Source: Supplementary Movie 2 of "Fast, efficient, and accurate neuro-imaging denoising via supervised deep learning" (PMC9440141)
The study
The authors train a neural network on pairs of still images of C. elegans neurons, one taken at low and one at high laser power, and test what it does when applied to calcium-imaging videos.

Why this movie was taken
It is a test recording of the head ganglion, held out from training. The animal is an L4 hermaphrodite of strain ZIM504 (Punc-31::NLSGCaMP5K; Punc-122::gfp; lite-1(xu7)), immobilised in a microfluidic device. Green is nuclear GCaMP5K, a calcium sensor in neurons that is brighter when calcium rises. Panels, left to right: 'Noisy' (low laser power), 'High SNR' (high laser power, used as the reference) and 'Deep Denoised' (network output from the noisy video, each time point processed independently). Low- and high-power stacks were taken alternately, about 100 ms apart. Each frame is a maximum projection of about 30 planes, 1 µm apart, with 10 ms exposure. The label 't' counts 1 to 300; the real frame interval is not given. Scale bar 5 µm according to the movie legend (10 µm in the related figure).

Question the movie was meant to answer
How do the nuclei, the background and the brightness changes over time compare between the three versions of the recording?

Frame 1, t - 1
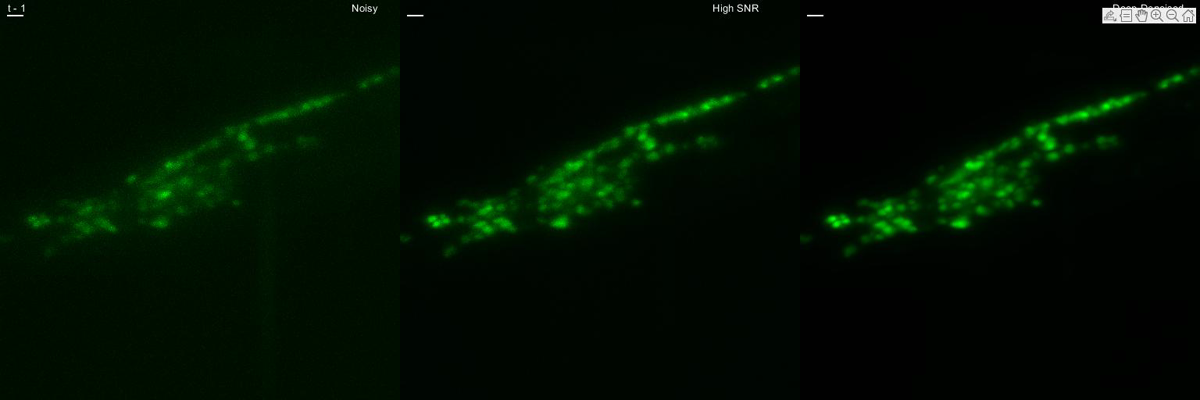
The head nervous system of this L4 worm lies still in its device, with calcium reported from inside each neuron's nucleus. The unc-31 promoter drives expression in most neurons, and the nuclear tag keeps densely packed cells separable while leaving their axons and synapses dark. When a neuron depolarises, voltage-gated channels admit calcium, some of which reaches the nucleus, so GCaMP5K gives a slowed, smoothed readout of activity. The lite-1 mutation removes a major blue-light receptor, limiting responses to the excitation light itself.

A small cluster near the probable nose end, likely the anterior ganglion, is separated by a sparse gap from the larger ganglia; the nerve ring, a neuropil without nuclei, probably fills that gap. The thin file of nuclei running tailward fits the retrovesicular ganglion and ventral cord motor neurons.

Nuclei already differ in brightness, but one time point cannot separate calcium from expression level or overlap in the projection. The main groups match across all three versions; at low power dim nuclei sink into haze, while the denoised output resembles the high-power reference. The test is whether later brightness changes also agree, allowing for real calcium shifts during the roughly 100 ms between paired stacks.

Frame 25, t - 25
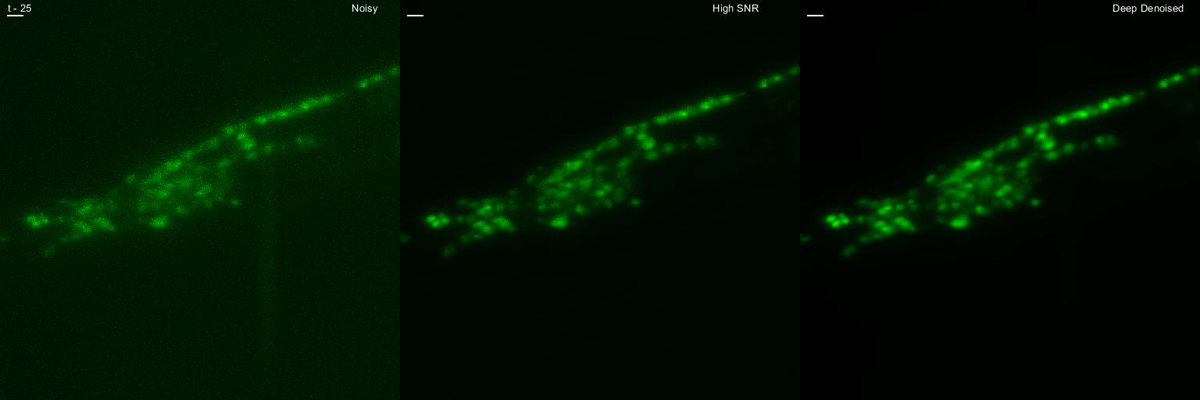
The immobilised head ganglia hold their positions, so brightness can be compared nucleus by nucleus, and two kinds of calcium change appear. A nucleus in the middle of the large ganglion, the brightest there at low power, loses signal slowly: relative to steady neighbours it falls by about a quarter between t 1 and t 25 at high power. It probably quietens gradually, although uneven bleaching could add to this. At low power it also has a sharp excess at t 1 alone. The high-power stack taken about 100 ms away lacks that excess, and nuclear calcium rarely clears so fast, so it is not good evidence of a response to light onset. The light receptor GUR-3, which lite-1 mutants keep, was found only in the pharyngeal neurons I2 and I4 (PMC9521893).

The second change is a shared, reversible rise. From about t 14 to t 22, nuclei at the front of the tailward file brighten with one just beyond its gap, and nuclei bordering the presumed nerve ring, already bright at the start, peak around t 20. These cells probably share synaptic drive.

As the brightest nuclei fade at low power the background rises, which suggests display rescaling rather than more GCaMP signal.

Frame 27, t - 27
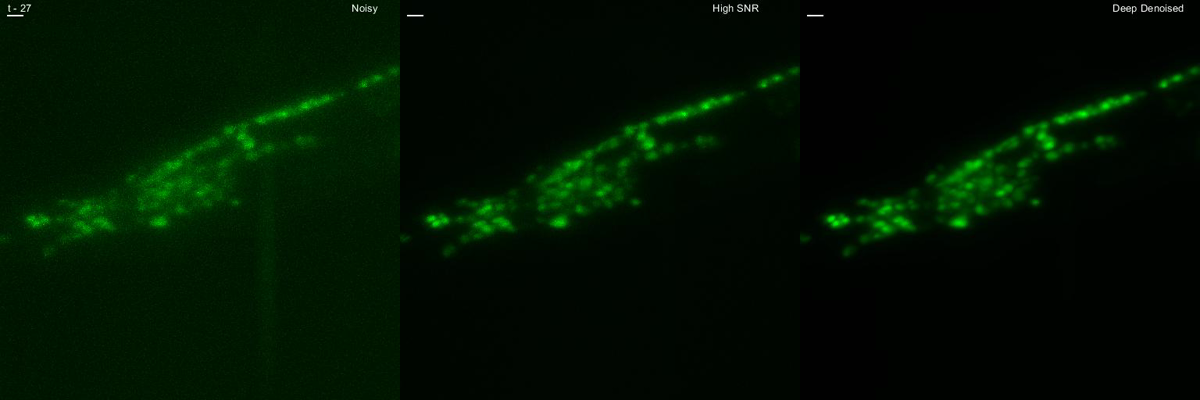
The head neurons show no clear change in activity over this interval: the nuclei keep their positions and almost the same relative brightness, so nuclear calcium is probably near steady over these few time points.

The apparent blackout at t 26 is not a silencing of the ganglia. The neurons stay bright in the high-power stack taken about 100 ms away, and nuclear calcium, which usually clears over seconds, could hardly collapse and recover in every cell at once. A single intense point far from the ganglia, probably a detector spike or cosmic ray, appears in the low-power version and likely forced the display to rescale, which supports the earlier rescaling explanation.

The network preserves the dimmed nuclei but spreads that point into a compact, nucleus-like spot. No neuron is seen there in the reference, and the spot is gone by t 27, so it should not be read as a calcium transient.

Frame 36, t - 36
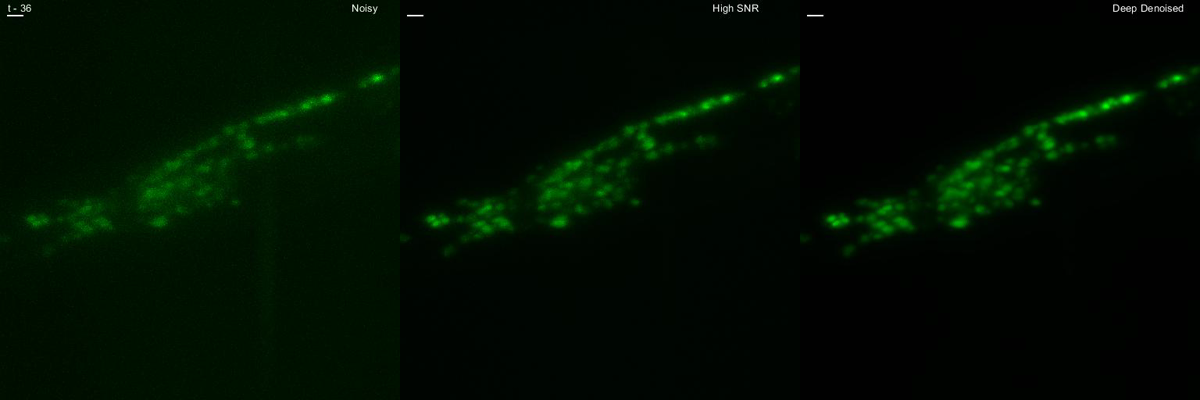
A set of neurons spread between the cord and the large ganglion switches on together, while another set switches off. From t 32 to 33, a nucleus near the tailward end of the continuous row, one beyond the gap and several in the front and middle of the large ganglion start to brighten. By t 36, relative to steady neighbours, the two cord nuclei have roughly doubled and risen by more than half, and the ganglion nuclei are up by about a third. Over the same time points the nuclei bordering the presumed nerve ring, bright until about t 28, fall back, as does one at the junction with the cord.

The rise is selective, builds over several time points and appears in all three versions, so it is real calcium entry rather than noise. Opposing sets like these fit a change of motor command: other immobilised worms alternate between backward and forward command states (PMC6624016), and AVA interneurons innervate the A-class cord motor neurons used for backward movement (PMC5780044). The rising cord cells are probably motor neurons sharing such drive, but their class and the direction cannot be read here.

The low-power ganglia and background dim together as the brighter cord nuclei reset the display. The denoised output keeps the switch, although each time point was processed alone.

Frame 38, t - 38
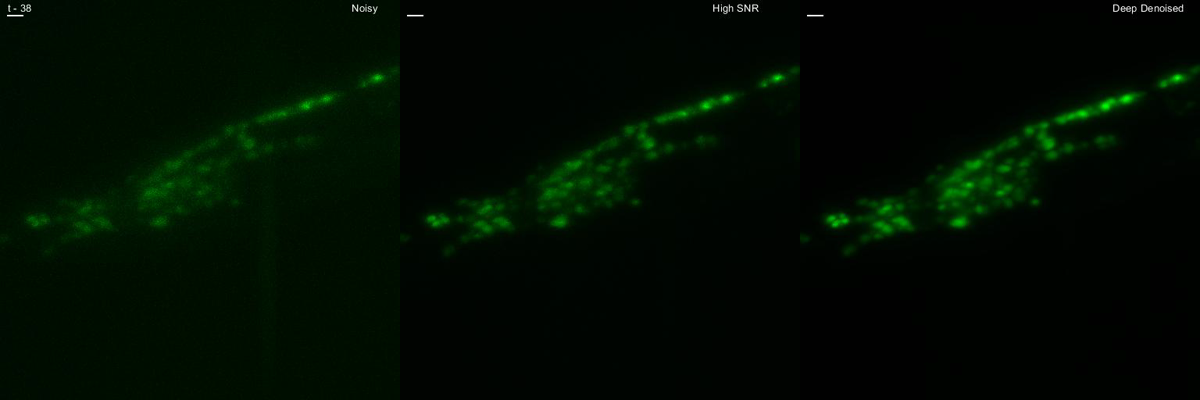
The newly active set is still raising its nuclear calcium. The two leading cord nuclei climb further from t 36 to t 38 at high power, and the front ganglion nucleus that rose with them climbs too, while the set's tailward ganglion nucleus has levelled off. Two more cells are joining: another nucleus in the cord row and one in the middle of the large ganglion, which had barely changed at t 36 and are rising by t 38. This staggered recruitment suggests drive spreading through connected cells, or some neurons with slower thresholds or calcium kinetics, rather than one simultaneous jump. The remaining nuclei stay near steady. The ganglia look slightly dimmer in the high-power stack at t 38 because its display is probably set by the brightening cord nuclei, not because of widespread quietening.

The low-power blackout at t 37 repeats the t 26 artefact: the high-power neurons stay bright. The network again turns an isolated point into a nucleus-like spot, now closer to the ganglion, where it could more easily pass for a firing neuron. The reference has no cell there, and the spot is gone by t 38.

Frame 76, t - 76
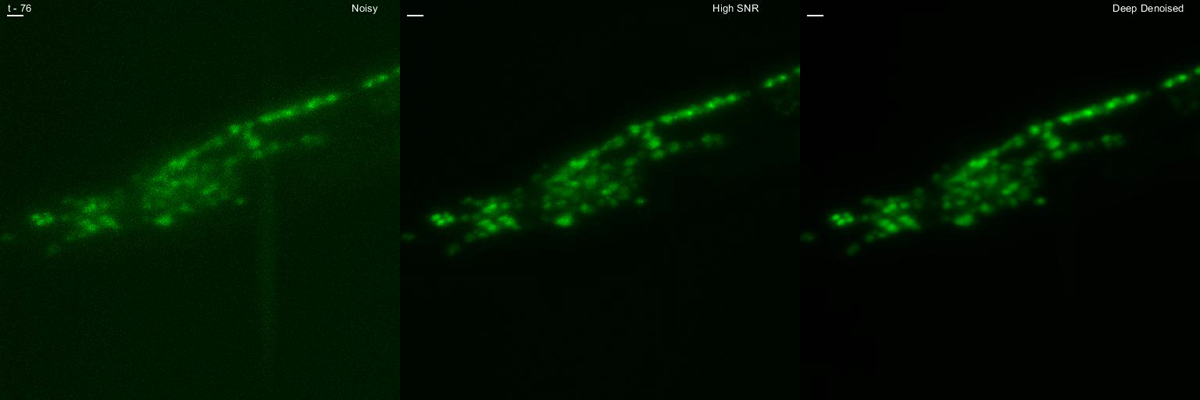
The active set of cord and ganglion neurons switches off, on and off again rather than relaxing once. Its nuclei stay bright until about t 54, with a brief partial dip near t 44, fall together by t 58 to 59, rise together from about t 60, and drop for good at t 73 to 75, so by t 76 they largely match their neighbours. Each fall takes only a few time points in the ganglion nuclei and somewhat longer in the cord, as expected when depolarisation ends and calcium is cleared at different rates. Bleaching could not do this.

Other cells mark the changes. One nucleus toward the front of the ganglion brightens briefly at t 55 to 58, just as the first bout ends, like neurons active in turns after reversals in other worms (PMC13246447), though its identity is unknown. A ring-side nucleus of the opposing set rises in the short gap between bouts. After t 73, nuclei at the front of the cord file and just beyond its gap brighten as the active set falls.

The low-power ganglia and background brighten as the cord fades, again suggesting rescaling. All nuclei also move tailward by about a third of a scale bar, nearly half of it between t 72 and t 76 as activity switches, so a small muscle contraction may accompany the change.

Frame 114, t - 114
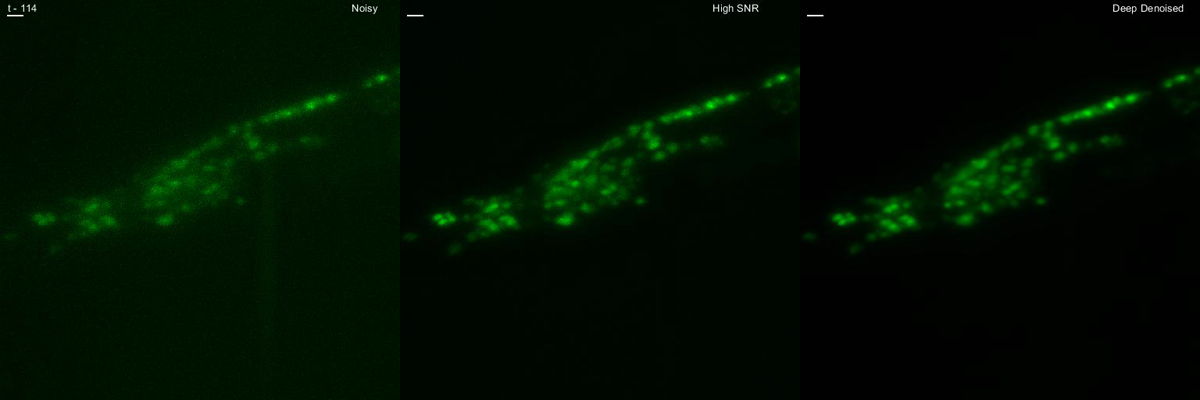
The head neurons hold one activity state and then switch back to the other. From about t 76 to t 102 the opposing set is active: nuclei at the front of the cord file, one just beyond its gap, and several bordering the presumed nerve ring stay bright, the ring-side nucleus at the ganglion's front edge joining only near t 79. The cord and ganglion nuclei of the earlier bouts are at their lowest.

At about t 104 the pattern reverses within a few time points. Two front ganglion nuclei rise first, the two leading cord nuclei follow over the next few time points, and they remain raised at t 114 while the ring-side nuclei fall. The same cells are recruited as in the earlier bouts, in all three versions, so this is a recurring network state and not a tilt of crowded nuclei. Mutual inhibition between command circuits could keep the two sets from being active together, as with the anti-correlated AVA and RME neurons of other recordings (PMC13661047).

The high-power reference darkens at t 82 and t 98 while the low-power and denoised neurons stay bright, so these are display artefacts, each with an isolated point outside the ganglia. By t 114 the low-power ganglia and background dim together because the cord is bright again.

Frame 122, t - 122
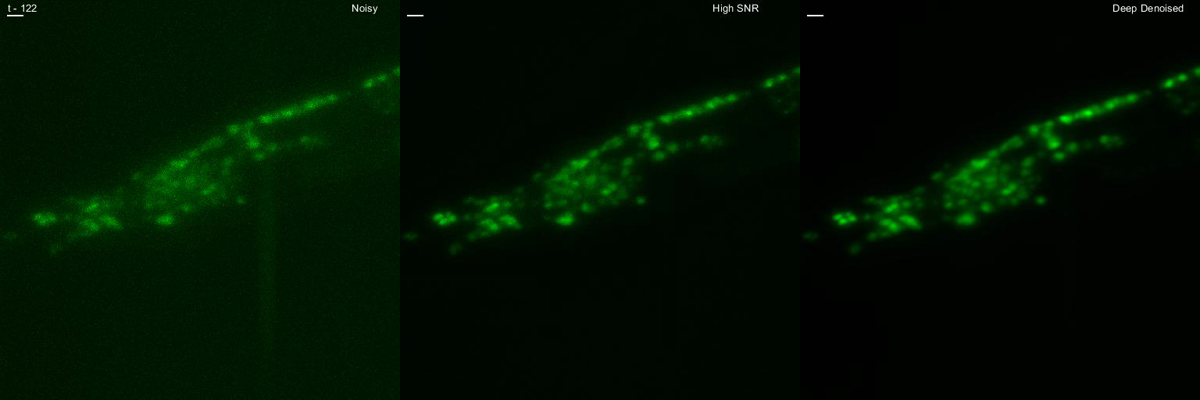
The active cord and ganglion set switches off, and the opposing set takes over. The ganglion nuclei beside the presumed nerve ring lose most of their raised calcium between t 114 and t 116, which is why the front of the ganglion looks hazier, and the leading cord nuclei fall more slowly, to baseline by about t 117 to 118. The loss is therefore shared by ganglion and cord, in all three versions. As it happens, one front ganglion nucleus brightens briefly at t 114 to 117, as it did near t 55, so it again marks the end of a bout.

From about t 116 the nuclei at the front of the cord file brighten, and the ring-side nucleus at the ganglion's front edge follows by t 119 and stays raised at t 122. A head tilt would not raise and lower the same separate cells in this fixed order.

The bout lasted about ten time points, shorter than the first, so the state has no fixed duration here. The low-power background rises as the cord fades, again consistent with display rescaling.

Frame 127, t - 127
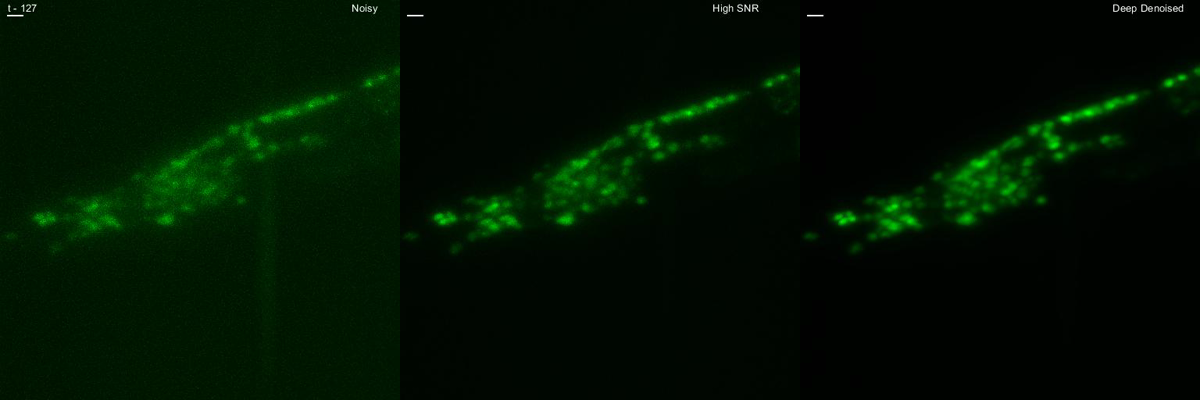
The opposing set is still the active one, but it begins to fade at the end of this short interval. The ring-side nucleus at the ganglion's front edge peaks near t 123 to 124 and has slipped slightly by t 127, along with nuclei at the back of the anterior cluster and the front of the cord file. The ganglion and cord nuclei of the earlier bouts are still low. The front half of the large ganglion therefore stays hazy because its strongly active cells are silent.

The low-power blackouts at t 123 and t 126 repeat the earlier artefact, because the high-power stacks show the neurons still bright. At t 126 two isolated points fall on or beside real nuclei at the ganglion's cord-side edge, and the network turns them into a pair of nucleus-like spots. In position they could pass for two neurons firing together, yet the reference shows no matching flash and they are gone by t 127. Nuclear calcium would normally decay more gradually, so agreement with the reference and persistence across time points are safer evidence of activity than location.

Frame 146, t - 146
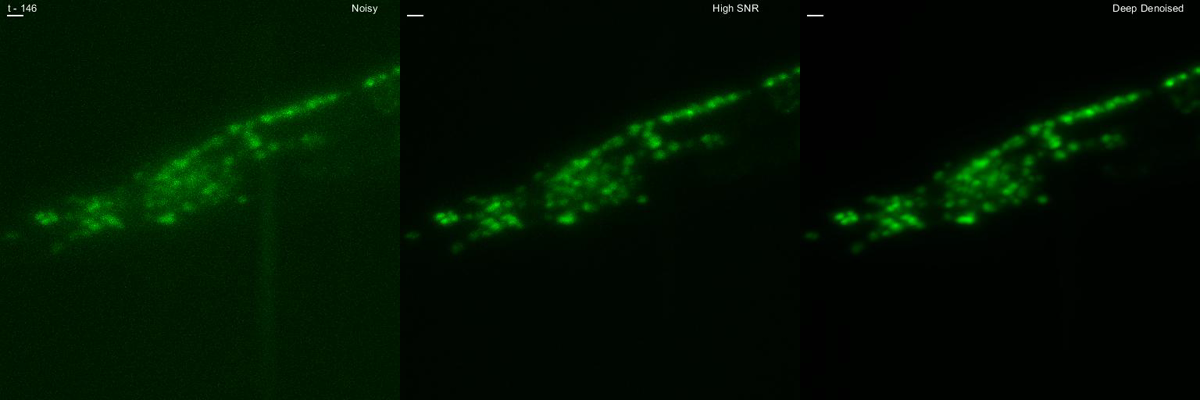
The head network runs through another complete bout. From t 128 the same front ganglion nuclei brighten first, the leading cord nuclei follow within a few time points, and the nucleus in the middle of the ganglion comes last. All are raised until about t 137, then fall together by t 139 to 140. This is why several ganglion nuclei stand apart until t 137 and then blend into the haze. As they fall, the opposing nuclei at the front of the cord file brighten from about t 141 and the ring-side nucleus from about t 143, both still raised at t 146.

The repeat strengthens the view that these are two mutually exclusive network states. The order, with ganglion nuclei leading, fits premotor neurons driving cord motor neurons, although different calcium kinetics in each cell could give the same order. The animal does not visibly bend, so any motor command stays unexpressed.

In the low-power version, ganglia and background dim together around t 133 to 137 and recover by t 146, because the cord nuclei that set the display brighten and then fade. The wider population is not silenced.

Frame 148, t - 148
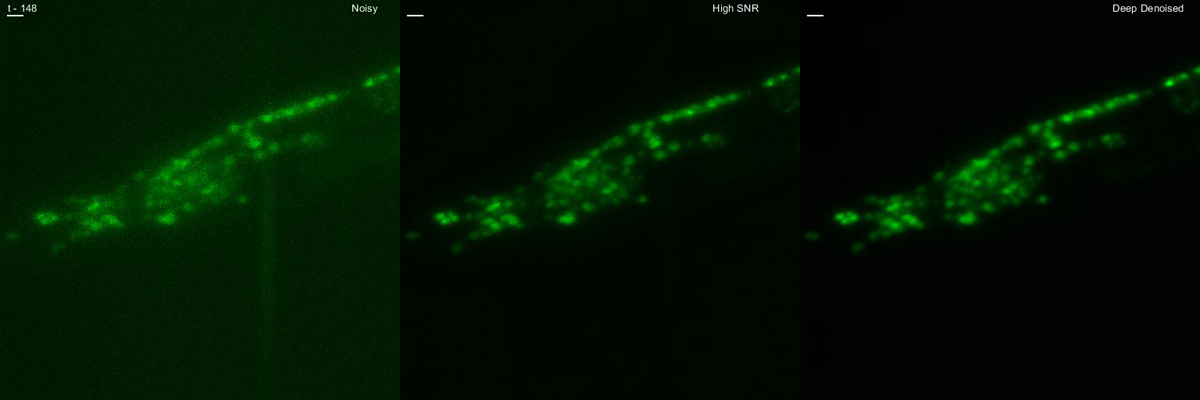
The head neurons show no clear change in nuclear calcium over these two time points. The large ganglion's middle stays hazy, the cord stays even, and the anterior cluster keeps its relative brightness. A prominent nucleus, or overlapping pair, on the ganglion's edge away from the cord looks slightly more compact by t 148 in all three versions, but its brightness barely differs, so a tiny head shift is likelier than a calcium change.

The low-power blackout at t 147 is again not silencing, since the high-power neurons stay bright. The denoised neurons dim together yet keep their relative pattern, as expected if one intense point reset the display range; a real loss of activity would probably spare some cells and recover unevenly. The network again turns that point into a nucleus-like spot, here outside the ganglia, where the reference shows no neuron, and it is gone by t 148.

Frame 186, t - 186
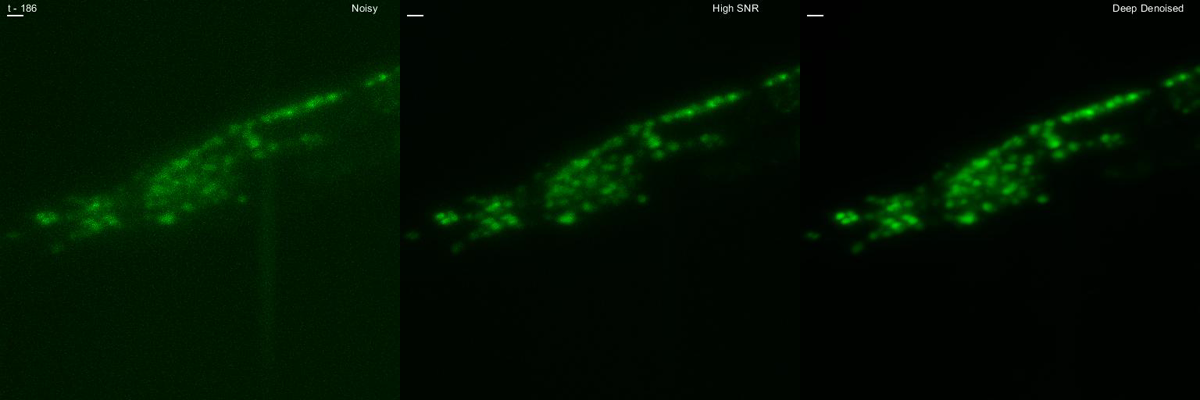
The opposing set stays active for most of this interval, and then the network switches again. Until about t 178 the ring-side nucleus at the ganglion's front edge stays bright, and a nucleus near the ganglion's edge away from the cord builds slowly from about t 148, peaks near t 170 to 175 and declines. Meanwhile the cord nuclei of the earlier bouts creep upward by roughly 15% between about t 148 and t 180, which could reflect gradual depolarisation toward threshold or recovery after the last bout.

At t 183 two front ganglion nuclei brighten abruptly, and by t 185 to 186 the tailward ganglion nucleus and the leading cord nuclei have joined, while the ring-side nucleus drops. The separation of nuclei at t 186 is therefore calcium entering the same recurring set, and it appears in all three versions. The tissue barely shifts in these time points, so tilt is an unlikely cause.

This state lasted more than 35 time points, longer than the earlier ones, so dwell times vary widely. The low-power background darkens at t 186 as the cord brightens, which is display rescaling rather than quietening.

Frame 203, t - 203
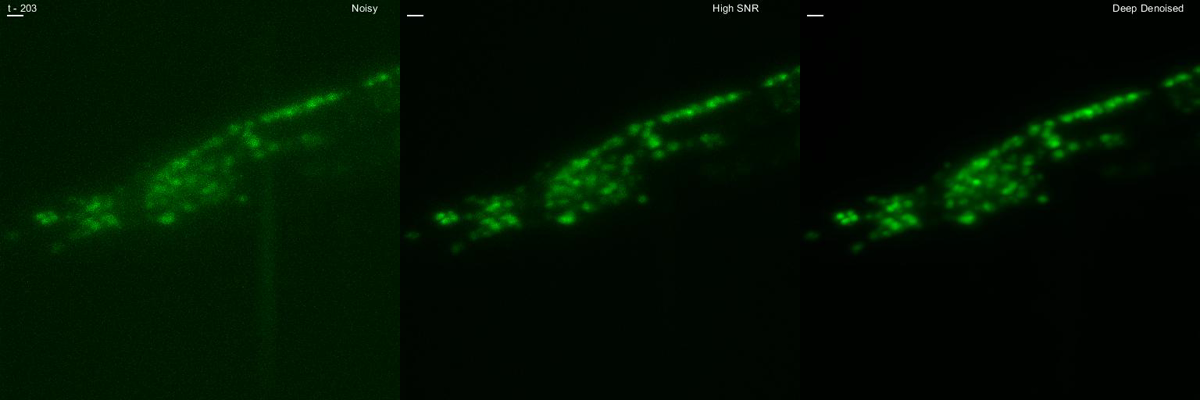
The recurring cord and ganglion set is active through nearly the whole interval, with its members peaking at different times. The leading cord nuclei climb to a maximum near t 189 to 190 and then sag, and the ganglion nucleus toward the tailward side declines gently, although both stay above baseline until about t 200. The front ganglion nuclei hold a high plateau to t 203. One nucleus near the middle rises only from about t 192 and remains prominent, making it again the latest to join.

The changes that look like opposite shifts inside the ganglion are thus staggered activity within one shared bout. Adaptation of some cells under continuing drive, while slower cells accumulate calcium, would produce this. The cord rise is smaller than near t 36, and it decays before the ganglion plateau ends, so coupling between command-like ganglion cells and cord cells may weaken during a long bout.

The ring-side nucleus of the opposing set stays low throughout. The anterior cluster and most edge nuclei keep nearly the same relative brightness, so only a minority of head neurons takes part.

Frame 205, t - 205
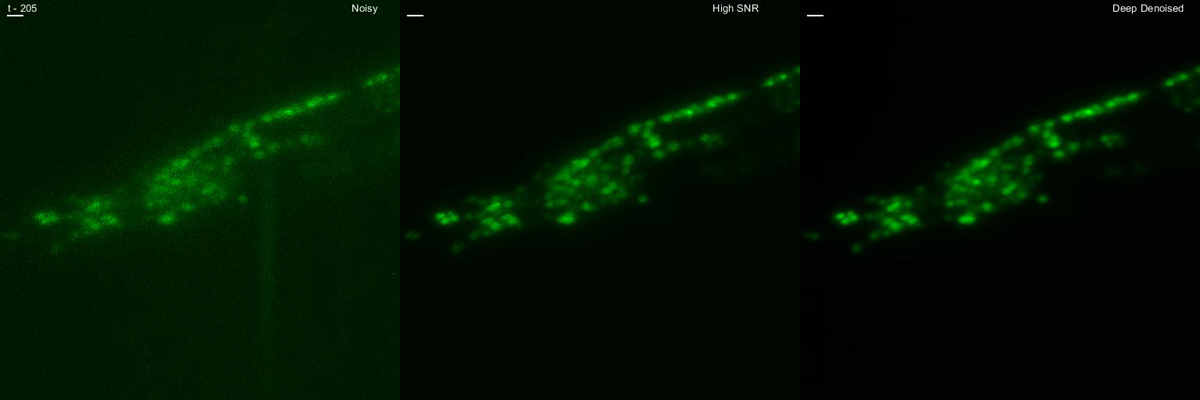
The long bout begins to end across these two time points. The front ganglion nucleus that had held its plateau loses most of its excess calcium between t 203 and t 205, and the other raised ganglion nuclei fall with it, in all three versions. The cord nuclei, already low, drift down slightly. At the same moment the nucleus that brightened as earlier bouts ended, near t 55 and t 114, starts to rise, together with another on the ganglion's far side. A cell active only at such transitions could help end the state or signal a following command, such as a turn.

The low-power blackout at t 204 is again not silencing: the high-power neurons stay bright, and the low-power ganglia are back at t 205. The network enlarges the intense point into a nucleus-sized spot with a fainter companion, well outside the ganglia, where the reference shows no neuron. Neither persists, so they are not calcium transients. The denoised neurons keep their faint arrangement beneath this, which fits a reset display range rather than lost activity.

